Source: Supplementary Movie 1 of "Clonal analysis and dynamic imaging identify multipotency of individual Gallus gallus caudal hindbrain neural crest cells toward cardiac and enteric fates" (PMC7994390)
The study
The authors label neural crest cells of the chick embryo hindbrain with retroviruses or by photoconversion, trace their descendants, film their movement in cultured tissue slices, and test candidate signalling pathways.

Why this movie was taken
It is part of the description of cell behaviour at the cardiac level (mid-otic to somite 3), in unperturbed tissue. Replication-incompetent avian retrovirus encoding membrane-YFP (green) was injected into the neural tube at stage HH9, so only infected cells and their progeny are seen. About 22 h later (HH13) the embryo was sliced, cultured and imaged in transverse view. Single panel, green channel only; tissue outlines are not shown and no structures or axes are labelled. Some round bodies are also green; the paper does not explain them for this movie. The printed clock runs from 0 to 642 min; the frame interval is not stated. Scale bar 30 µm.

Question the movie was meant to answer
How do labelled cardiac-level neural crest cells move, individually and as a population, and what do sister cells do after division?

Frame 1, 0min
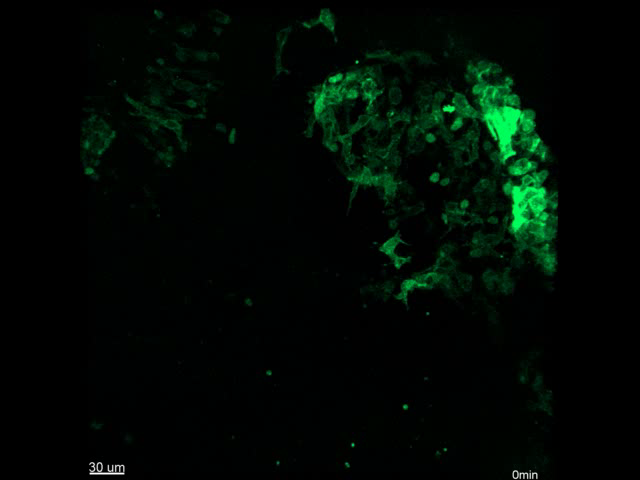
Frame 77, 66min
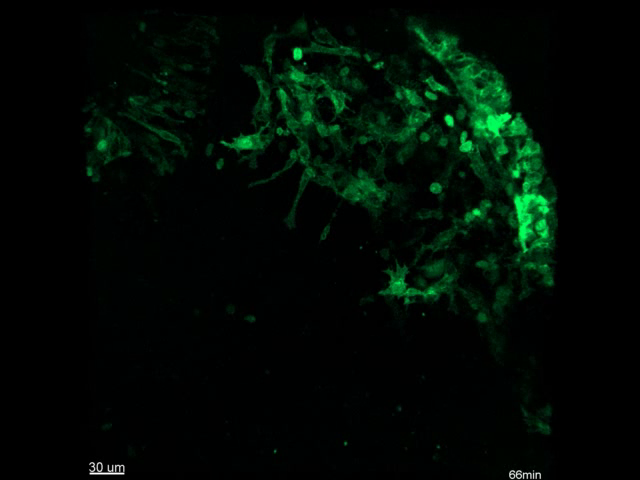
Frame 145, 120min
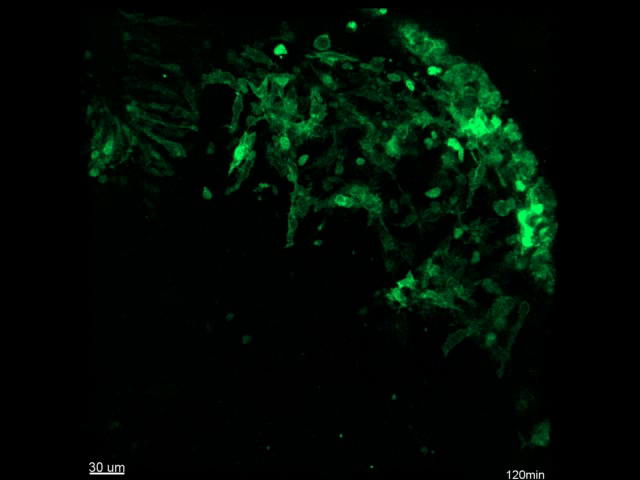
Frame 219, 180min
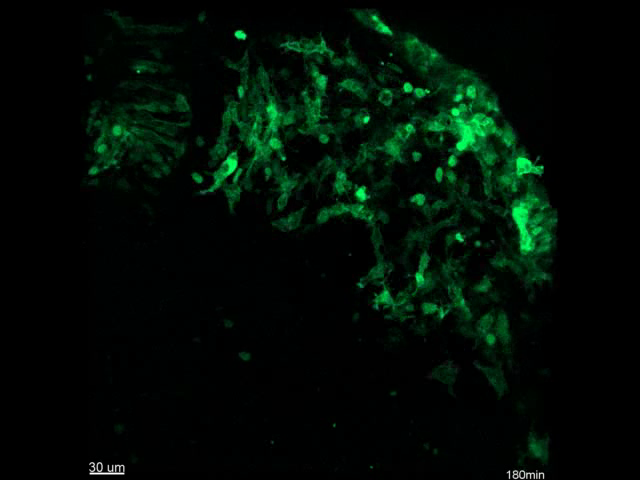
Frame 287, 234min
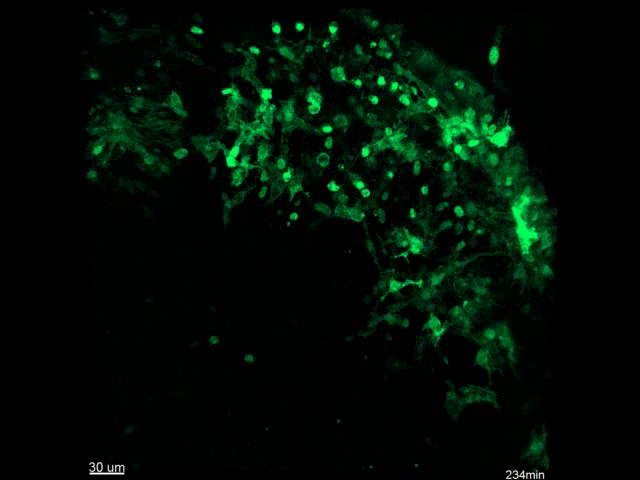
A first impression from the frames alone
A membrane reporter shows many separate nucleus-like bodies. Seen: uniform, filled ovals much smaller than the rounded, membrane-ringed cells occur throughout. Some condense to rods and split into parallel bars (0-12, 210-222, 516-522 and 618-630 min), and many show no surrounding cell outline. Established: a membrane-targeted reporter should outline cells, and parallel separating bars are typical of anaphase chromatin. Inference: a second, nuclear-labelled population may be present, for example from a mixed or different virus stock. If so, the movie holds two partly independent sets of cells, and the nuclear set could give a much cleaner division and migration record than the membranes. Dying cells or autofluorescent blood cells may account for some bodies.

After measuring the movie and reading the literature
Some green ovals are second-virus nuclei
At least some green ovals in this "membrane-labelled" chick movie behave like dividing cell nuclei, as expected from a second, nucleus-labelling virus that the paper prints on its figure panel but leaves out of its text and captions.

What cannot be tested comes first: this is a one-channel movie, so neither DNA content, cell death nor spectrum can be checked, and I did not establish what fraction of the ovals are nuclei.

Neural crest cells carrying only a membrane label should appear as hollow outlines. This movie also contains many filled ovals, and the first reader suspected nuclei from a second virus. That reading is supported, and the paper already prints it.

The strongest pixel evidence is division. I ran the same search for paired parallel bars over all distinct time points of Movies 1 and 2 and read the 24 best candidates of each by eye. In Movie 1, 5 of 24 are clear pairs of separating bars, with 2 more probable; in Movie 2, labelled membrane-YFP only, 0 of 24 are. In 4 of the 5 a single compact body comes first, and the fifth has already split when the movie opens. In 3 of the 5 no ring surrounds the dividing body. The cleanest, at 510-534 min, goes from a bar to two bars 7-8 µm apart with near-zero signal between and outside them, then to two smooth ovals. That is established behaviour of chromatin at anaphase. The H2B-YFP movie contains similar filled ovals.

Other measurements are weaker. A count of compact objects gave a median of 100 per frame in Movie 1 and 64 in Movie 2, because it also detects membrane cells and debris, and a measure of membrane halo gave the same value in both. Movie 2 has some bright round bodies too. The counts alone would not have decided the matter.

The source does. Fig. 4a, drawn from this movie, is printed 'H2B-YFP / Mem-YFP'; Fig. 4g, from Movie 2, is printed 'Mem-YFP'. The main text and both captions name only membrane-YFP. Methods describe mixing stocks that include both YFP viruses and tracking cells by their nucleus. The stated double-infection probability of 0.019 makes it likely that ovals without outlines are cells with the nuclear virus alone; that is inference. Some ovals may be dying cells or blood cells, uncounted.

Combined nuclear and membrane labelling of chick crest, and this H2B-YFP virus in cardiac crest, are published. What remains is a mismatch between panel and caption, useful to anyone reusing the movie but not a discovery. Score low.

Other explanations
1. Dying or dead cells explain most ovals: about 0.1; explain some: likely. For: bright beads and fragments, and round bodies also in Mem-only Movie 2. Against: 5 splitting-bar events in Movie 1 and the printed H2B label. No death marker, so untested for the rest.
2. Autofluorescent blood cells as main cause: about 0.02. For: the paper reports nuclear-like blood-cell autofluorescence. Against: reported in red; does not explain bar-splitting. Dim isolated ovals in the central dark field remain untested.
3. Optical sections or internal pools of membrane-YFP as cause of the bars: about 0.02. Against: 3 of 5 events lack any ring, and 0 of 24 candidates in Movie 2 show bars.
4. Compression or repeated frames: rejected for the clear events. Blocky compression is visible, but each event runs through successive independent time points.

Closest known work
Nearest: PMC7994390 (source, opened) - the Fig. 4a panel label states both viruses, so nothing biological is left as new; only the mismatch with its text and captions.
PMC6721792 (opened, passages) - same laboratory, virus and cells, H2B-YFP from HH9-10; labelled peripheral cells were HNK1-positive. Differs: no mixed membrane label in the passages read.
PMC2954993 (opened, passages) - chick neural crest with membrane and nuclear labels in time-lapse, nuclei about 10 µm. Differs: separate colours, plasmids.

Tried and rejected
Compact-object counting as proof: rejected, not specific (Movie 2 median 64 against 100; poor on Movie 4 because of the crop). Halo measure: 0.16 in both movies, uninformative. Random sample of 40 detections per movie: unblinded and one frame each, so used only as a check on the detector. Two scripts returned nothing and were replaced. A word search of the peer review file returned 'no match', so the file was read in sections. Earlier wording that the ovals are 'mostly' nuclei: narrowed, because it was not counted. Spectral check: impossible, one channel.

